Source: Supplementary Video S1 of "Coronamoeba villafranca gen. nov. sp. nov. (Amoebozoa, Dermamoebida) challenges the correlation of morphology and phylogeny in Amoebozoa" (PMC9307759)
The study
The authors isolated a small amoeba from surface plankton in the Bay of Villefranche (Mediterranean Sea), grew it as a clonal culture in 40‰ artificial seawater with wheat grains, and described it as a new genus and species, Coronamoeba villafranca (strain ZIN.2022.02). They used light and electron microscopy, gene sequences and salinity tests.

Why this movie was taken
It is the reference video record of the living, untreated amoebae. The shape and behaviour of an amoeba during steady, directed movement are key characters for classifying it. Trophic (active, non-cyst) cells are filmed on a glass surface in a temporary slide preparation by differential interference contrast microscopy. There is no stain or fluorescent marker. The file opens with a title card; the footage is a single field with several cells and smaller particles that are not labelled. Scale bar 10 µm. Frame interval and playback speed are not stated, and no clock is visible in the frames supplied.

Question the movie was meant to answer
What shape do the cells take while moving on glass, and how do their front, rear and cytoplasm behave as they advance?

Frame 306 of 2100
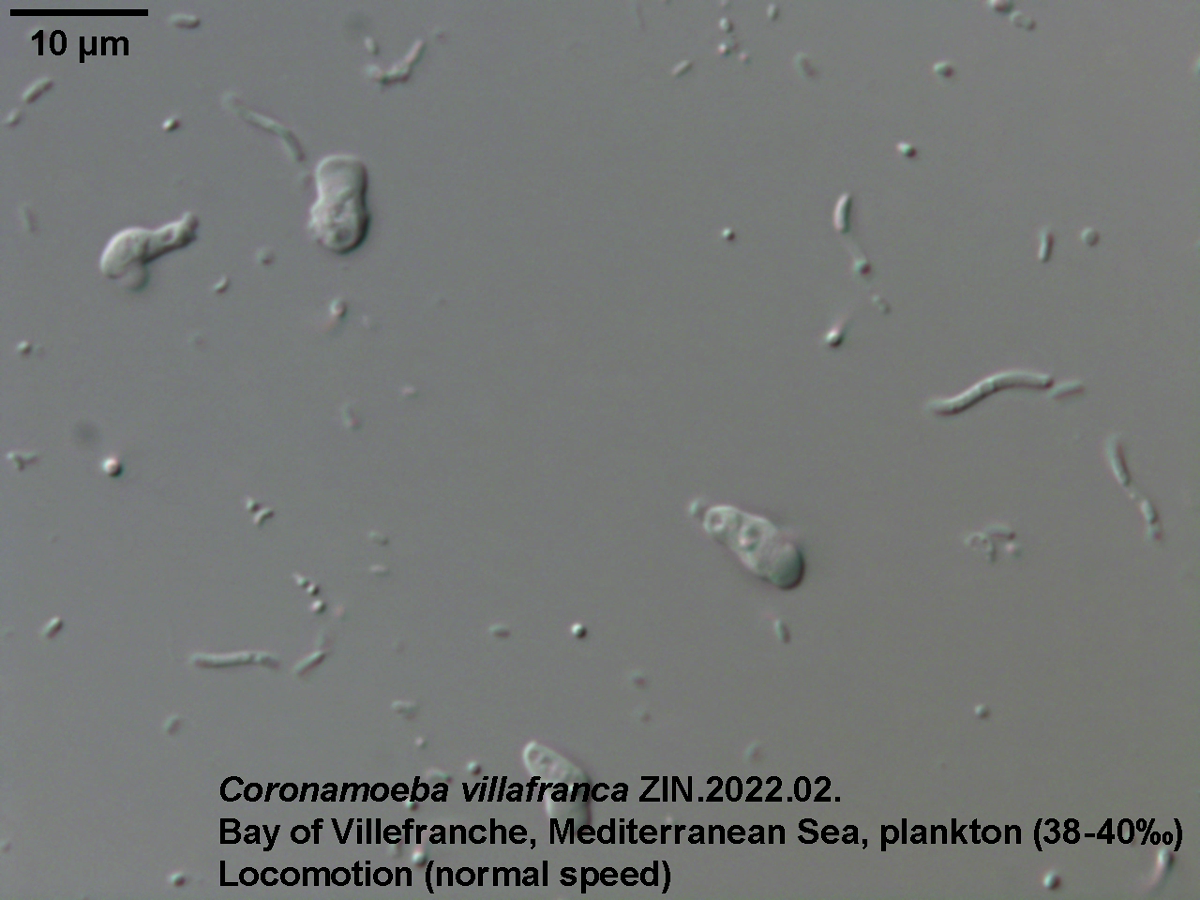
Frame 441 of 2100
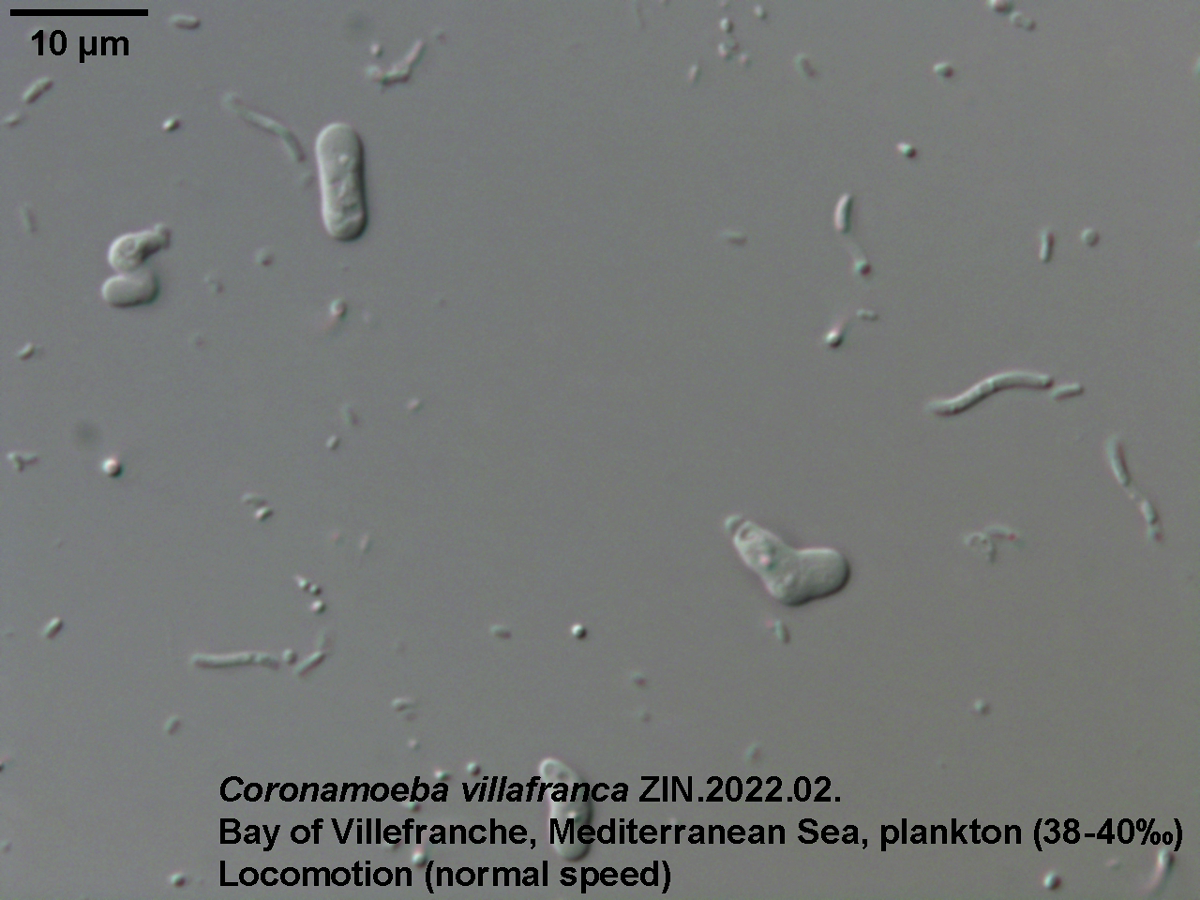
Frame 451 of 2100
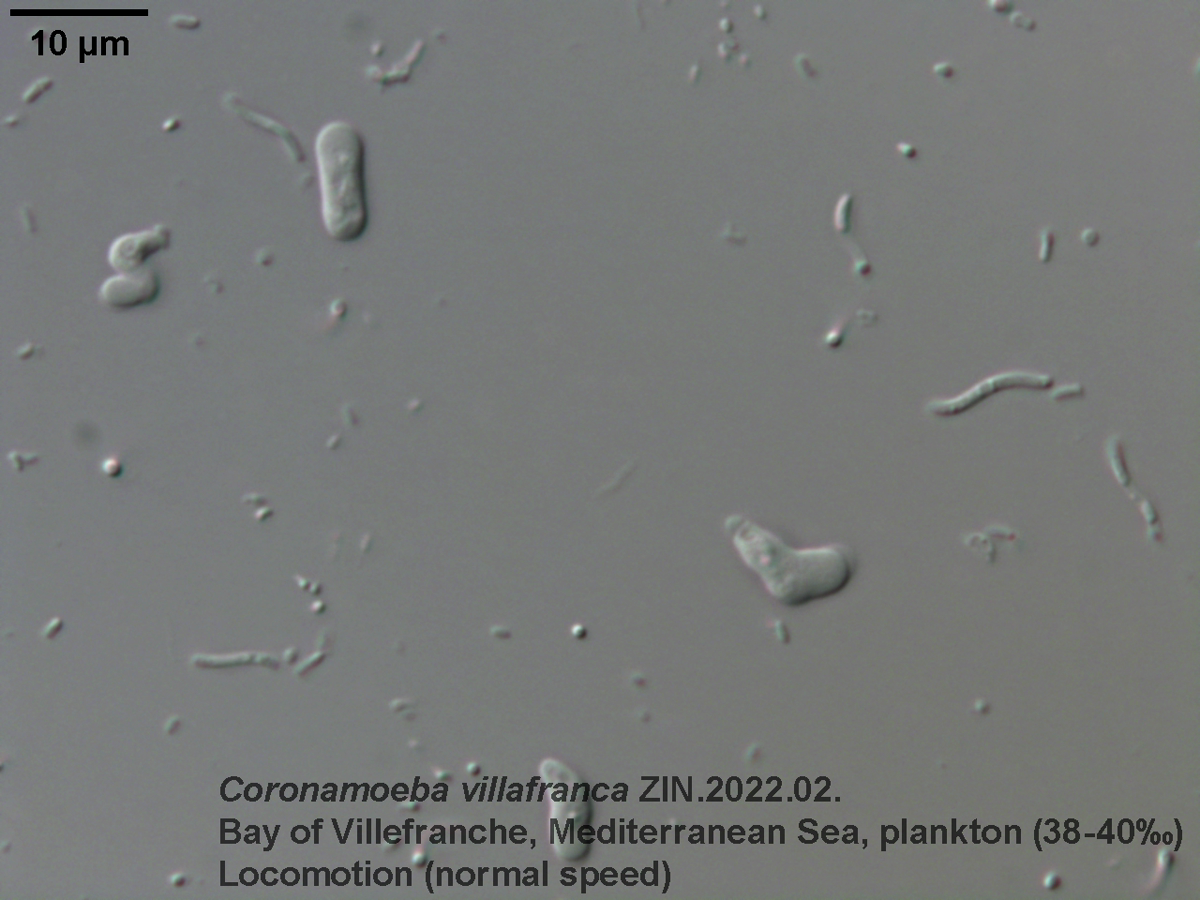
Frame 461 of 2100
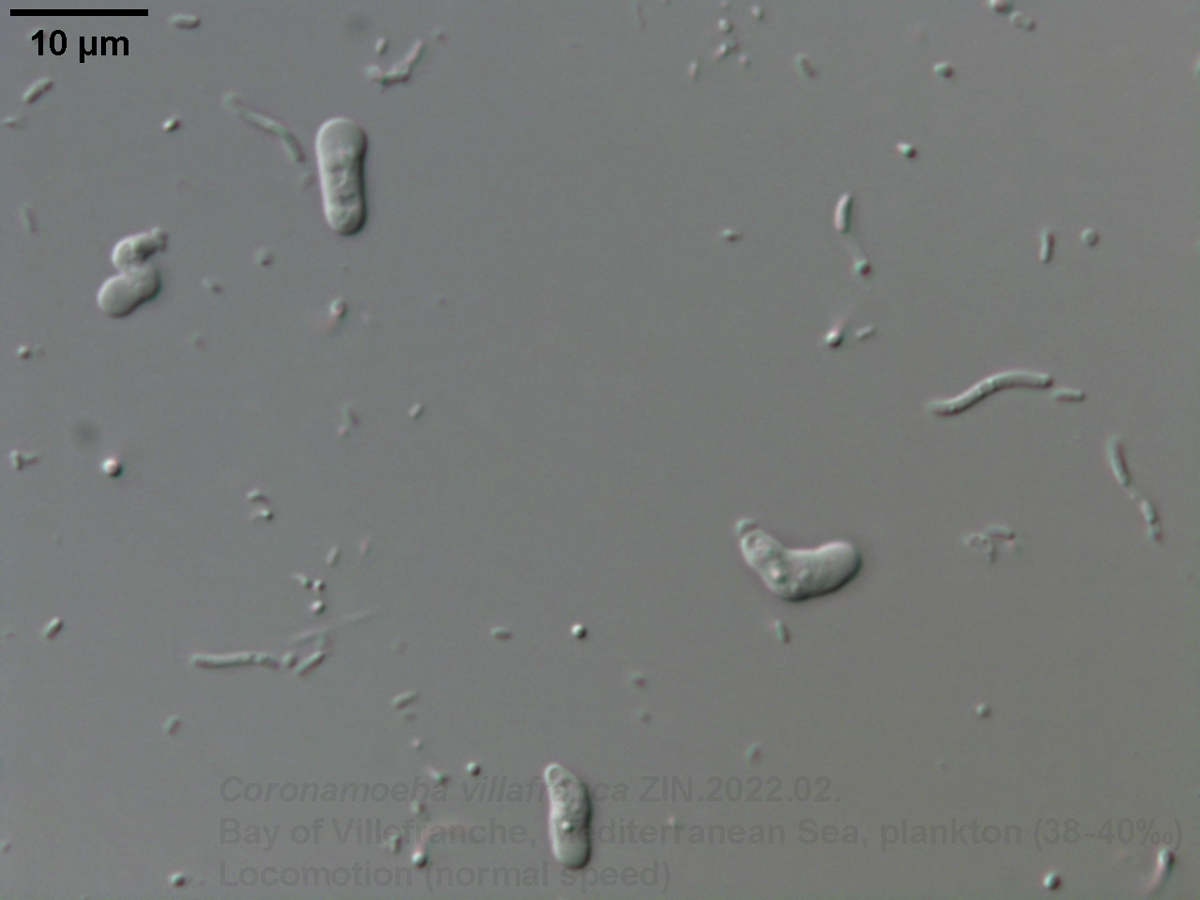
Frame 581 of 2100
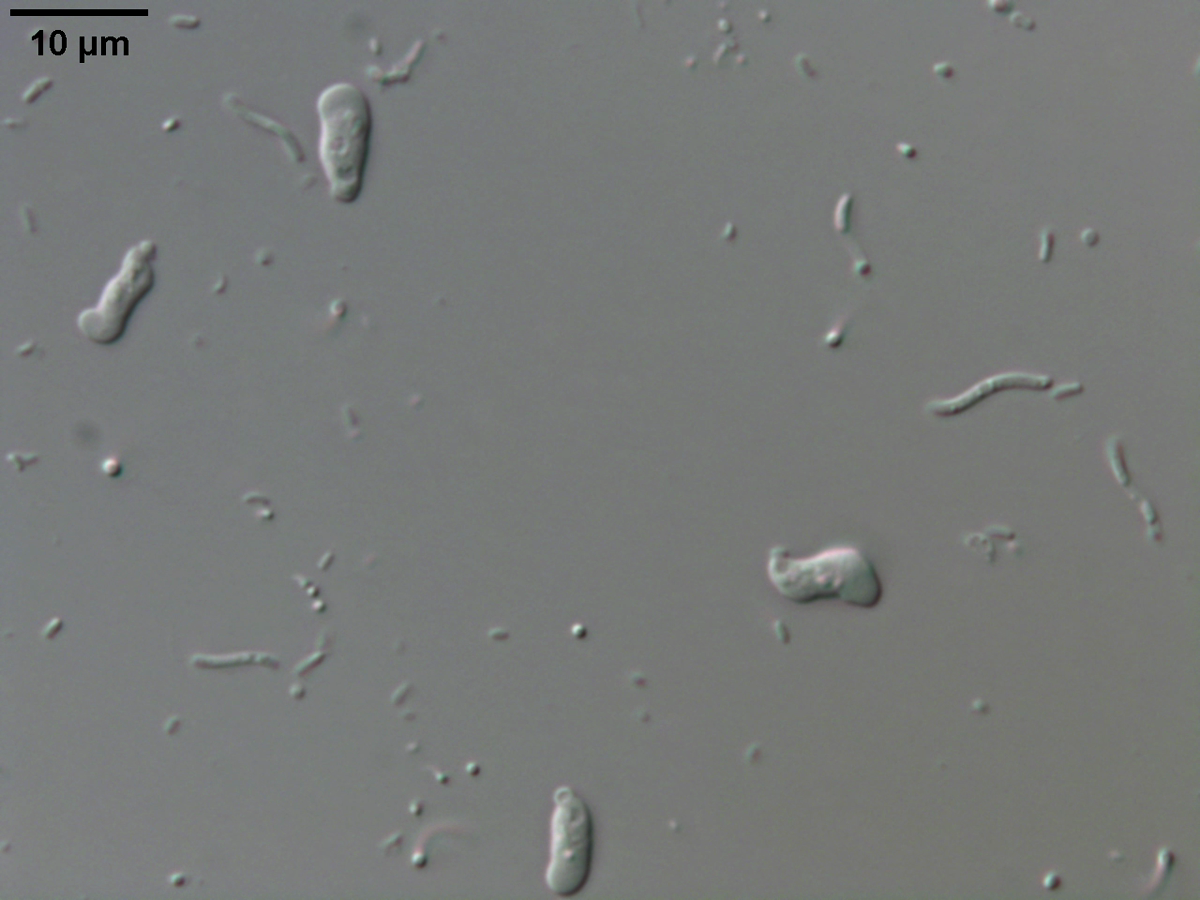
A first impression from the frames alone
Front lobes alternate from flank to flank, so the cell zigzags yet keeps one heading. The cell bends to one side (360), back (420-461), then shows a corner lobe (581-599), a lobe on the opposite flank (719-731), a side bend (898), recovery (936), a straight tongue (1078), the opposite bend (1198) and a limb curling back (1291). Net travel remains in one direction. Geometry relative to the straight crawler at 1316, 1377 and 1451 indicates that the uppermost cell later is the same one, still on nearly that heading. Alternating left-right pseudopods sustain persistence in Dictyostelium. Here a bleb-like lobe cycle might do the same, with local memory such as a stiffer repaired cortex on the last-used side. True alternation rather than chance is an inference.

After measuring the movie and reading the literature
Amoeba's front lobes switch sides, order unproven
One tiny marine amoeba pushed front lobes to its left and right while its body travelled almost straight; lobes changed side in 21 of 30 successive pairs by eye, but automatic measurements of the same cell did not show more switching than chance.

What cannot be shown comes first. The claim needs lobe sides scored blind in many cells, and heading compared between cells that alternate and cells that do not. This paper has one movie, and lobe side was scored in one cell, so true alternation and its role in holding the heading stay undecided.

What is seen is solid. The central amoeba pushes hyaline lobes to either flank, and registration through the stage moves shows that the uppermost cell of the second field is the same individual, still doing so. Over about 43 µm its smoothed centroid path is only 2% longer than a straight line, although its heading drifts. The front swings by about 26°; the body barely zigzags, with a lateral SD near 0.1 µm once slow curvature is removed.

The lobes do not alternate strictly. By eye, unblinded, 32 lobes gave 21 switches and 9 repeats in 30 pairs. Shuffling the same sides gives 15.5 on average (p = 0.027), which speaks for a loose bias. Three things speak against accepting it. Automated growth angles at the same lobes give 12, 15 or 19 changes of 30, depending on window (p = 0.94, 0.59, 0.078), and evenly spaced samples show no excess. A side judged relative to the previous lobe switches two-thirds of the time even for independent lobes, and my score partly used that reference. No rhythm exceeds surrogates. Yet the automated angle matched the eye in only 56-69% of lobes, so its negative result is weak too. I lean to roughly independent lobes around a stable axis (60%) over a loose bias (35%).

Whether alternation keeps the course is untested. In simulation random sides still give 78% of the step length as net travel, against 84% for strict alternation, but alternation narrows the heading. The top cell went equally straight without visible side lobes, but only for 5 µm and with a noisy front measure. A stiff repaired cortex cannot be seen in DIC, and the published memory model uses the opposite sign.

The source paper already reports bulging in changing directions and a "sinusoidal path" and draws it in Figs 1 and 2; Figs 3 and 6 add no sequence. Statistical alternation with persistence is established in Dictyostelium and zigzag turning in microglia. Only the unproven side count in this one cell would be new.

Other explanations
1. Real but loose left-right bias as in Dictyostelium (about 35%). For: 21/30, shuffle p 0.027; compatible with 0.75 (p 0.33); change fraction 0.54 in 60-frame bins equals the median of a simulated 80%-switching cell and the 95th percentile of a coin-toss one. Against: automated shuffles null; autocorrelation trough -0.19, shallower than in 94-99% of all simulated lobe models, including coin toss, so that simulation fits poorly.
2. Strict alternation (under 3%). Against: 9 of 30 pairs repeat a side; interval CV 0.49-0.70.
3. Alternation sustains the heading (untested; about 15%). A following-body simulation gives net/step 0.84 strict and 0.78 random, but heading spread 7° and 24° (5-95% 12-46°): alternation would narrow heading. Observed heading SD 11.7° lies between but is another measure. The top cell had net/path 0.99 without visible side lobes in 305-637, the same as the central cell then; but it moved only 5.1 µm, and its automated front-angle SD was 34° against 26°, contaminated by halo and debris, so this comparison is weak.
4. Stiffer repaired cortex as memory (untested): no cortex marker in DIC.
5. Drift, focus or splice artefact (under 2%): debris stays still while the cell deforms.
6. External cue: cells head in different directions by eye, which argues against one common cue; not tested.

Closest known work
PMC9307759 (source, opened in passages): same organism and movie; changing bulge direction and sinusoidal path, no statistics.
PMC2668753 (nearest known for alternation; opened in passages): Dictyostelium, ~2000 pseudopods, split pseudopods alternate about 3:1, autocorrelation significant to six splits, straight zigzag runs. Same idea; here one bulging limax-shaped cell, 30 pairs, bias unproven.
PMC2920832 (opened in passages): alternation 0.74 in wild type, persistent-walk model.
PMC3110194 (opened in passages): zigzag turns in microglia and a model cell, proposed as general.
PMC3310873 (opened in passages): memory makes recently active cortex MORE excitable, opposite in sign to the reader's stiff cortex.
PMC13598255 (opened in passages): Naegleria directional memory; no left-right alternation in the passages returned.
PMC5532237 (abstract in search only): geometry predicts bleb site.
Left as new: only the unproven side count in Coronamoeba.

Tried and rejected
First segmentation run gave no output. Phase correlation in blurred stage moves missed the sideways pan; pairwise registration replaced it. Hysteresis event lists alternate by construction; used only for intervals. Fixed-bin sign test has low power: strict alternation gives only 0.62 changes. The square-wave simulation fits the real trace poorly. Binomial test against 2/3 assumes independent triples and one reference frame, which my score does not satisfy; shuffle tests added. Bottom-cell tracking failed (areas ~89,000 px). My first draft called the switching chance-like; the shuffle of the eye score (p 0.027) and its poor match with automated angles made me withdraw that.

